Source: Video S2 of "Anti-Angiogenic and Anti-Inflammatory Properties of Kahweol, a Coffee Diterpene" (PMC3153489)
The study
The authors test whether kahweol, a compound found in unfiltered coffee, affects the growth of blood vessels and inflammation markers, using bird egg membranes, zebrafish larvae, mouse aortic rings and cultured human endothelial cells.

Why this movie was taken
It is the treated half of a pair; Video S1 is the untreated control. It shows a living 48 h zebrafish larva kept for 24 h in water with 50 µM kahweol (28.5°C, outer egg membrane removed beforehand). The paper says the videos were taken in the caudal region next to the vitellus (yolk), to look at the intersegmental vessels. The study used a transgenic line with fluorescent vessels, but this movie looks like plain transmitted light, with no fluorescent marker visible. Single panel; the pale patterned strips at both sides and the small cross at the right are probably from the screen or software, not the animal. About 25 of the 59 frames are distinct. Frame interval, total duration and scale are not given.

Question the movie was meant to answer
Is there blood flow along the intersegmental vessels of a larva treated with kahweol, and what does it look like?

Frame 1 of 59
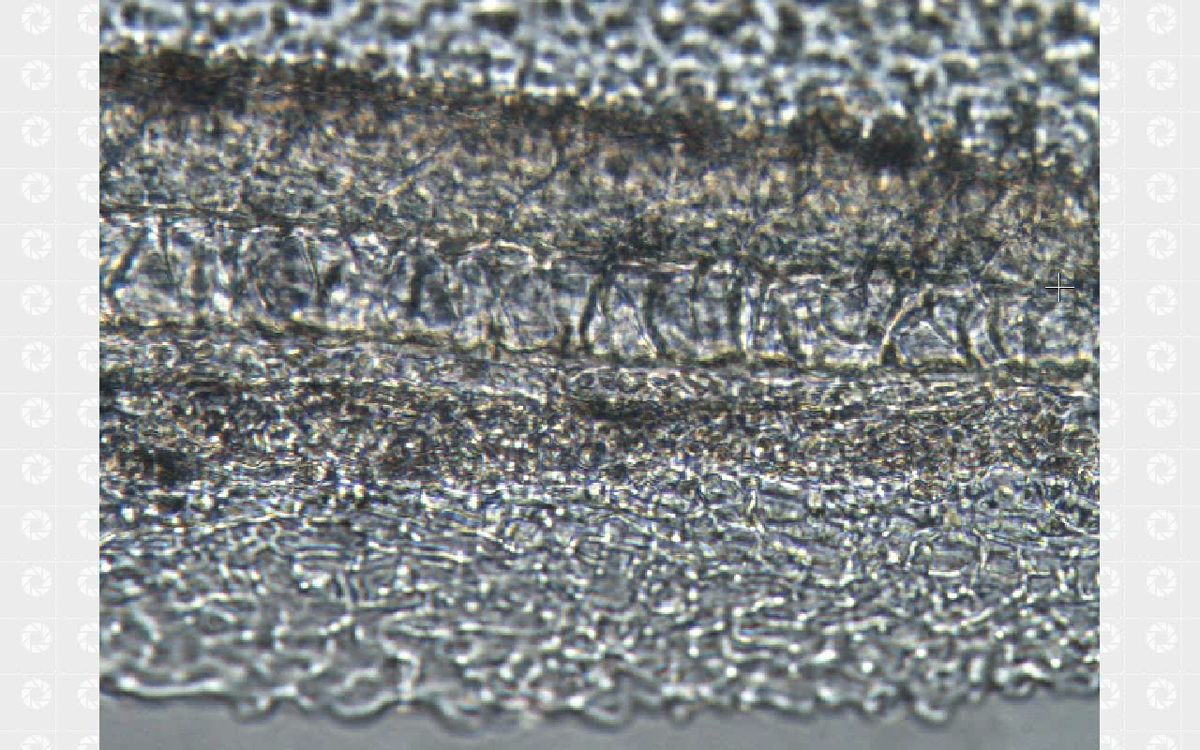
This is the tail of a living zebrafish larva, about three days old if treatment began at 48 h, seen from the side by transmitted light. The notochord is the clearest landmark: its large vacuolated cells press together inside a stiff sheath, forming the pale band crossed by dark cell walls. Somite muscle, crossed by a few oblique somite boundaries, lies on one side. On the other are a thin pale strip, a darker granular band and a broad fin fold with a ruffled margin. That second side is probably ventral, and the two strips probably hold the dorsal aorta and the caudal vein.

In zebrafish generally, the heart drives blood tailward through the dorsal aorta just beneath the notochord and back through the cardinal vein. Intersegmental vessels branch between somites, linking these trunks to paired dorsal vessels. Endothelial cells build them by sprouting, migrating and opening a lumen, so circulating red cells test whether a vessel is both connected and perfused. The experiment asks whether that holds after 24 h in kahweol.

At this moment the pale strip already contains a row of rounded, cell-sized outlines, probably blood cells in the aorta. I can't trace an intersegmental vessel; the notochord's cross-walls are not vessels. A still image cannot show flow, and unlabelled endothelium is hard to see. The coarse tissue texture and uneven fin margin might reflect stress, but optics or mounting could contribute.

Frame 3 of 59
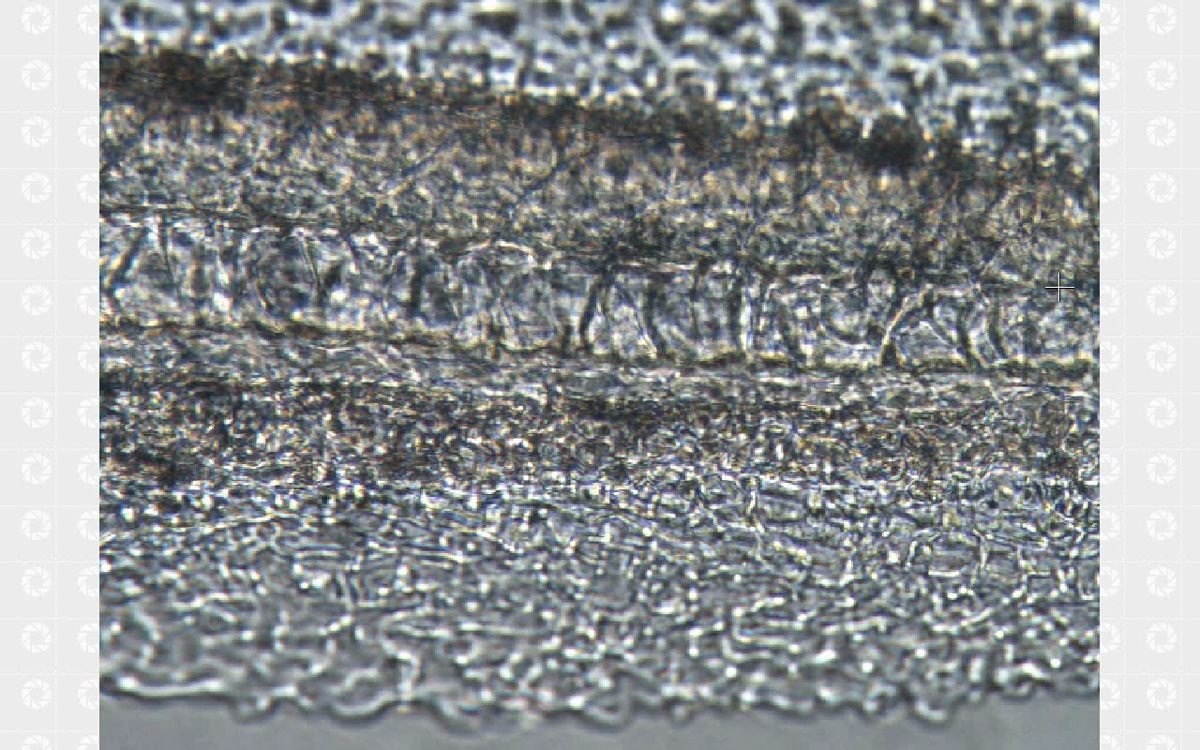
Blood is moving through the axial vessels beside the notochord. Between two neighbouring images the contents of two parallel strips, the presumed dorsal aorta and caudal vein, are exchanged, while the notochord walls, the tissue on its other side, the outer fin fold and a thin strip of tissue between the two vessels stay in place. Whole-body drift or a twitch would have moved these together, so circulating blood cells fit best, and the heart is probably still pumping after kahweol. The row of cell outlines in the aorta also smears into lengthwise texture, as it would if those cells had sped up.

A second venous territory changes with them: small bright and dark, cell-sized bodies shift along narrow curved channels at the base of the ventral fin fold, just outside the vein. These are probably branches of the caudal vein plexus, the network of small venous loops that lies there in zebrafish.

With one step between distinct images, I can't read flow direction or speed. I see no comparable change along an intersegmental path across the somites, which doesn't yet show that those vessels are unperfused.

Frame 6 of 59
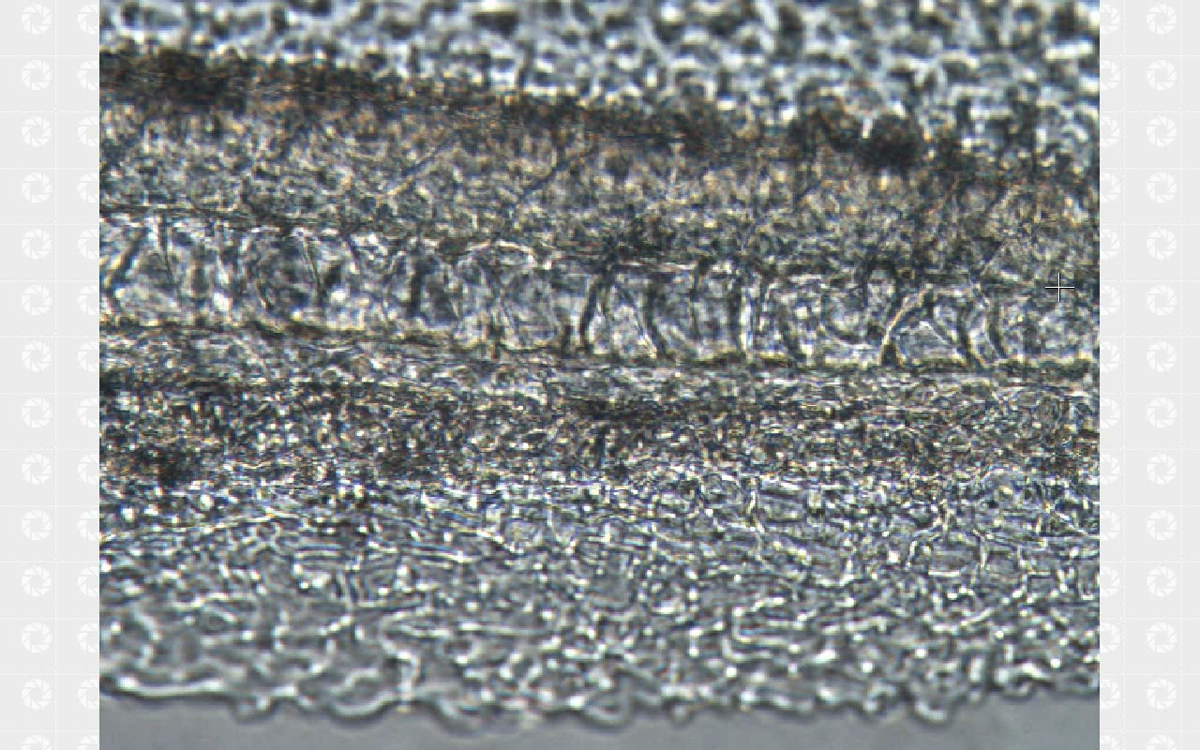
Blood cells keep moving through the axial vessels. The same two strips on the ventral side of the notochord exchange their contents again, and the narrow channels at the base of the ventral fin fold change with them. The notochord cell walls, the tissue on the opposite side and the fin-fold margin hold still. A second change in the same places makes continuing circulation more likely than a single twitch. A thin layer of tissue that does not change separates the two strips, as expected for a dorsal aorta and a caudal vein lying side by side. I can't follow one cell, so opposite flow directions remain unproven.

Across the notochord, a few thin oblique lines cross the somite tissue. They are probably somite boundaries, where intersegmental vessels normally run. Nothing visibly shifts along them, so this interval shows no intersegmental flow. Sparse red cells, a different focal plane or too few distinct images could still hide it.

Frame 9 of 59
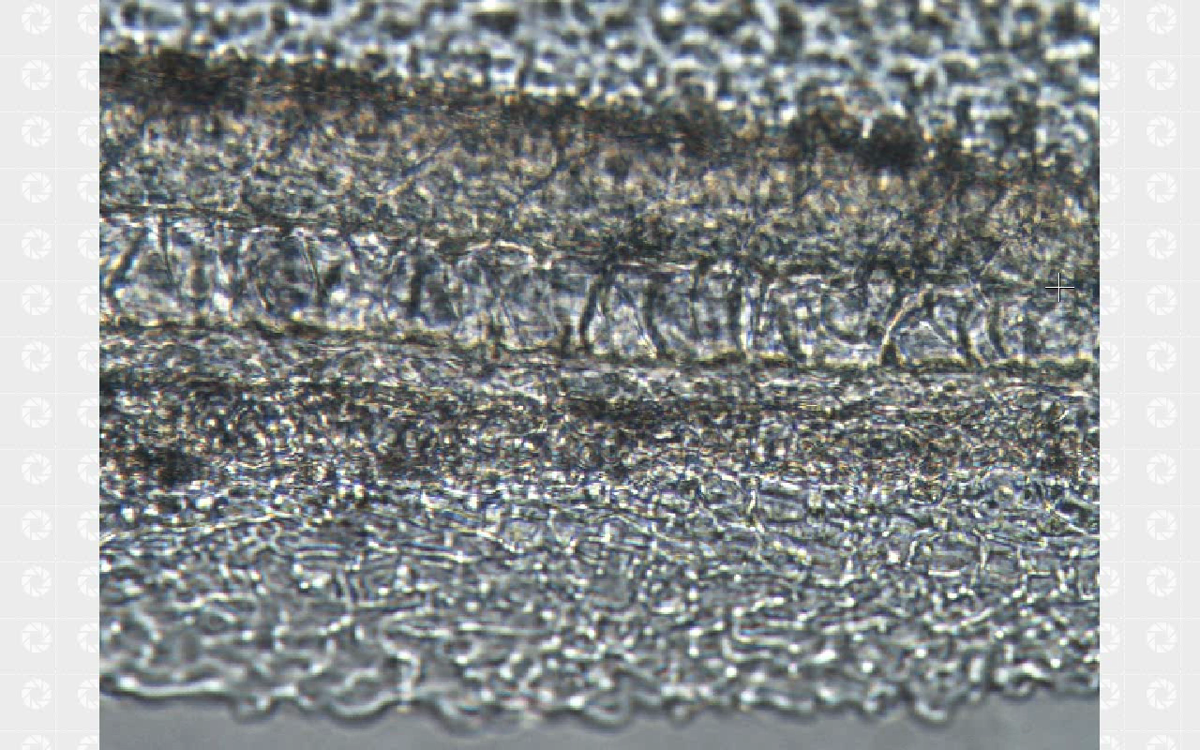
Blood cells probably continue to pass through the axial vessels. The pale layer under the notochord and the darker band beyond it are rearranged once more, while the notochord cell walls, dorsal somite tissue and fin fold hold still. The change comes as one step late in the interval. The stillness before it probably reflects repeated images rather than a pause between heartbeats, so pulse rate can't be read from it. Neighbouring blood cells look too alike to match across the step, leaving direction open.

The oblique lines across the somites again show nothing moving along them. In zebrafish generally, the dorsal aorta supplies the arterial intersegmental vessels, so axial flow would argue against heart failure as the reason for any missing flow there. A narrow, unopened or poorly connected branch could be responsible, but plasma carrying few red cells would look equally still without a label.

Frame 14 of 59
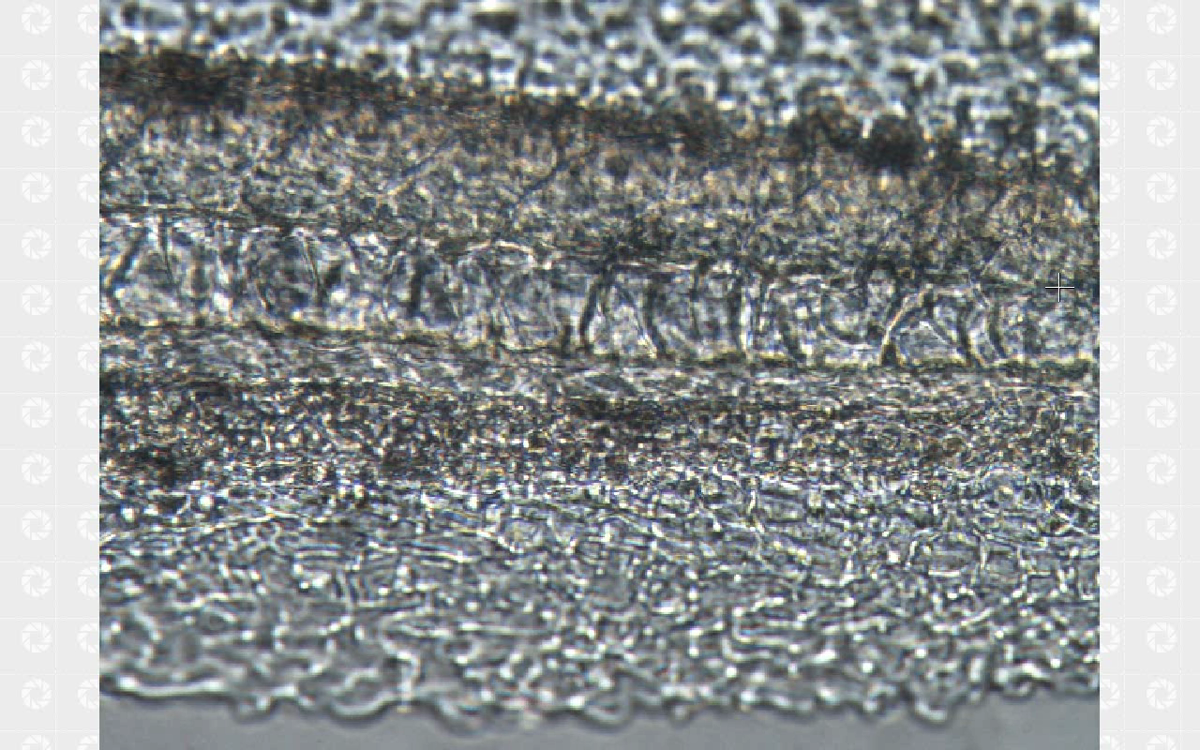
Blood cells are passing through the vessel against the notochord, probably the dorsal aorta, and their speed probably varies. The pale layer twice changes pattern here, first showing a row of rounded to oval outlines about the size expected of blood cells, then lengthwise streaks. Outlines fit cells slow enough to be resolved, and streaks fit cells smearing along the vessel during one exposure, as in arterial flow that surges with each heartbeat. The motionless fin fold is equally sharp in both images, so image quality does not explain the difference, although two patterns cannot be assigned to heartbeat phases. This strengthens the case for circulating cells over wall pulsation alone, though no cell can be followed to give direction.

The deeper band, probably the vein, is also rearranged but stays granular, without clear outlines. The notochord and oblique somite lines hold still, and no similar cells appear between the somites. The aorta is therefore probably supplied with cells, while intersegmental perfusion remains undetected rather than ruled out.

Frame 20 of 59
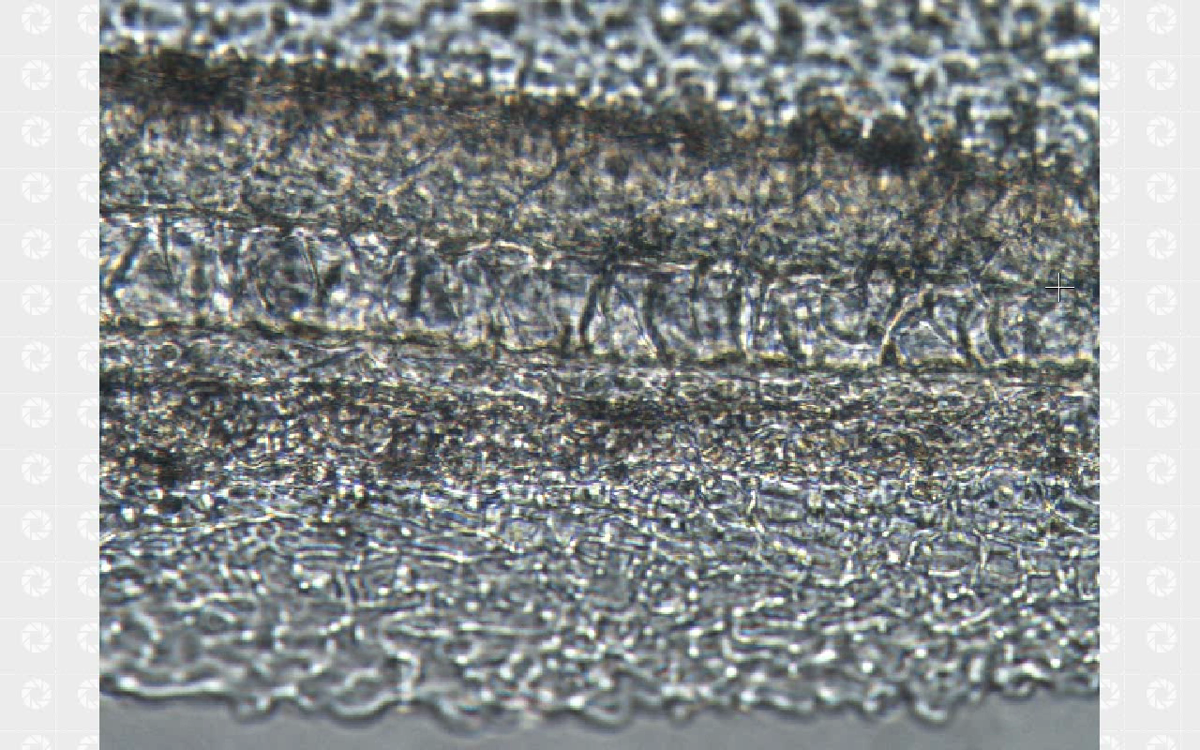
Blood cells in the presumed dorsal aorta probably slow again after a faster phase. The lengthwise streaks under the notochord first give way to a coarser mixed pattern with a dark patch, then to a row of small rounded outlines, including a distinct ring further along the vessel. Streaks and resolvable cells have now alternated more than once in the same layer, which supports pulsatile flow driven by the heart. With only two new patterns here, I can't time a beat, and no cell can be matched between them to show direction.

The deeper band also gains a few curved, cell-like outlines, which makes it somewhat more likely that the vein carries blood cells too, rather than just being shaken by the artery.

The somite tissue and its oblique lines remain still, with no cells entering them. Whatever kahweol has done, cells circulate in the trunk vessels without visibly reaching the intersegmental branches; a closed lumen, plasma-only flow or vessels out of focus remain possible.

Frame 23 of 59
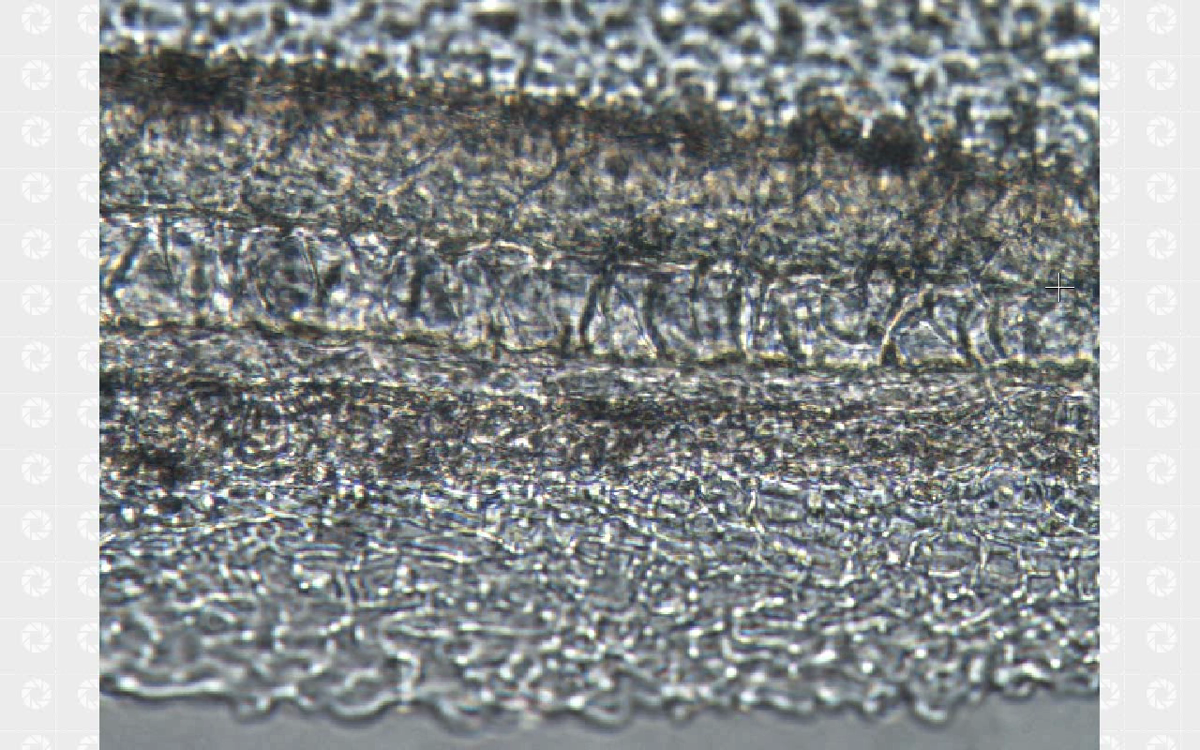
Blood cells in the presumed dorsal aorta have probably sped up again. The rounded outlines, including the distinct ring further along the vessel, are gone, and the layer under the notochord now shows smoother, lengthwise streaks, as expected if cells travel an appreciable distance during one exposure. Another return to streaking fits a beating heart pushing blood in surges, since the fin fold stays as sharp as before, but the beat still can't be timed.

The deeper band is rearranged and remains grainy, yet it too loses fine detail, by about as much as the aorta in this step. Venous cells may therefore also have sped up, as they would if some of the heart's pulse reaches the tail vein. No cell can be matched between the two images, so opposite flow directions remain unshown.

The somite tissue across the notochord and its oblique lines do not change. Even in this probable faster phase, no blood cells are seen entering an intersegmental path, but unlabelled plasma flow would go unseen.

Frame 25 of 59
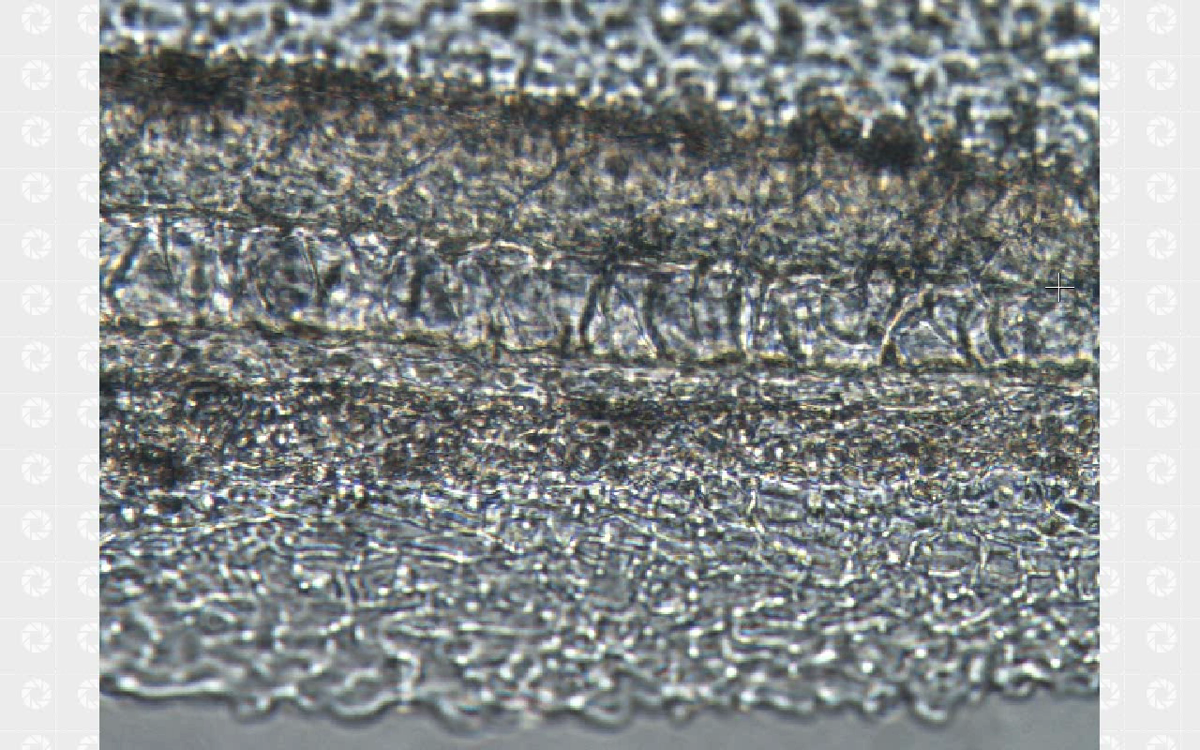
Blood cells have probably slowed again, this time in both axial vessels. Under the notochord, the lengthwise streaks give way to shorter, curved and rounded outlines. At the same moment the deeper band, the presumed caudal vein, resolves into several small rings and dark-edged ovals, clearer than before. Cells that move little during one exposure would look like this, so the vein very probably carries blood cells of its own.

Because both layers sharpen together, as both softened in the last interval, venous flow may also rise and fall with the heartbeat. The fin fold is no sharper than before, so better image detail is an unlikely explanation.

The dark patch between the two layers stays put while the cells around it are replaced, so it is probably pigment rather than blood. No cell can be matched between images to give direction. The somite tissue above the notochord is unchanged, and even in this slower phase, when cells are easiest to resolve, none appears along an intersegmental path.

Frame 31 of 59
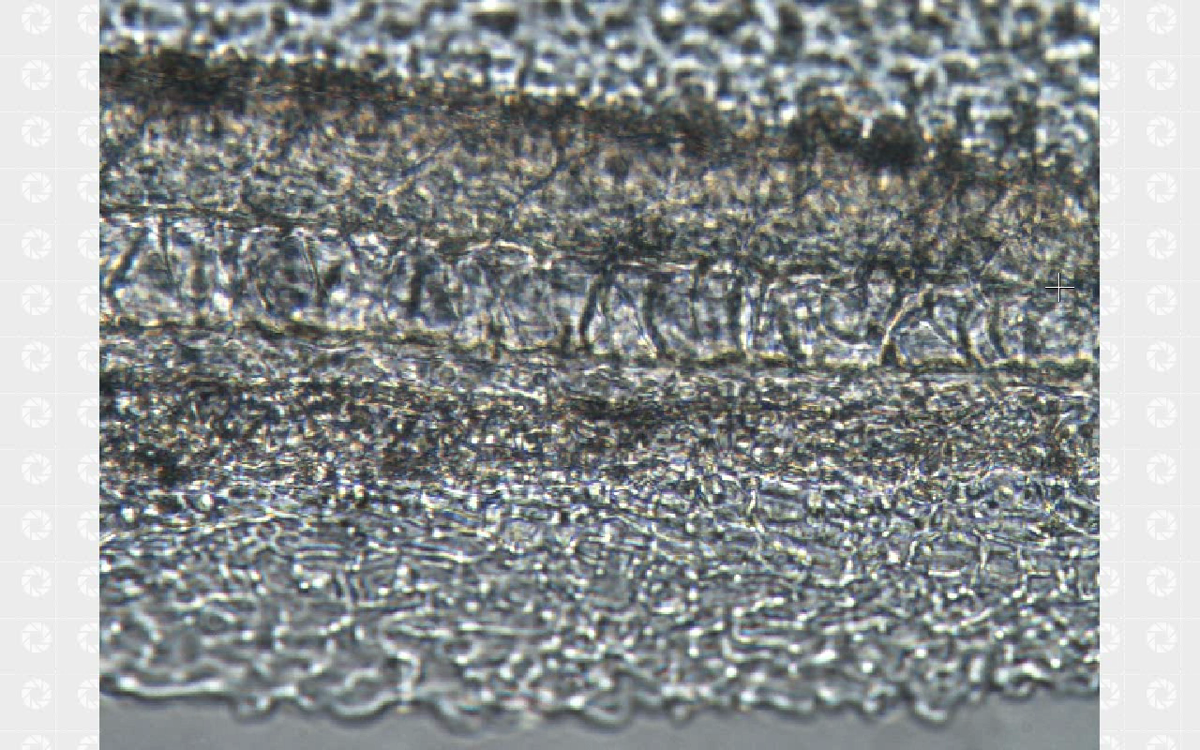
Blood cells in the presumed dorsal aorta have probably gone through another fast phase and begun to slow. The layer under the notochord first turns smooth and hazy, the smoothest it has been so far, with outlines drawn out lengthwise, and then regains a few short, curved, cell-like edges. This repeats the earlier alternation and fits pulsatile flow from a heart still beating after kahweol.

The deeper band, probably the vein, follows only weakly. It loses a little detail as the aorta turns smooth, keeping coarse bright grains and arcs, and does not clearly sharpen when the aortic outlines return. A pulse that is damped, and perhaps delayed, by the time blood reaches the vein would look like this, though two new patterns can't separate that from chance cell arrangement.

Across the notochord, the somite tissue and its oblique lines stay fixed and no cell enters them, so intersegmental blood-cell flow remains undetected despite renewed axial movement.

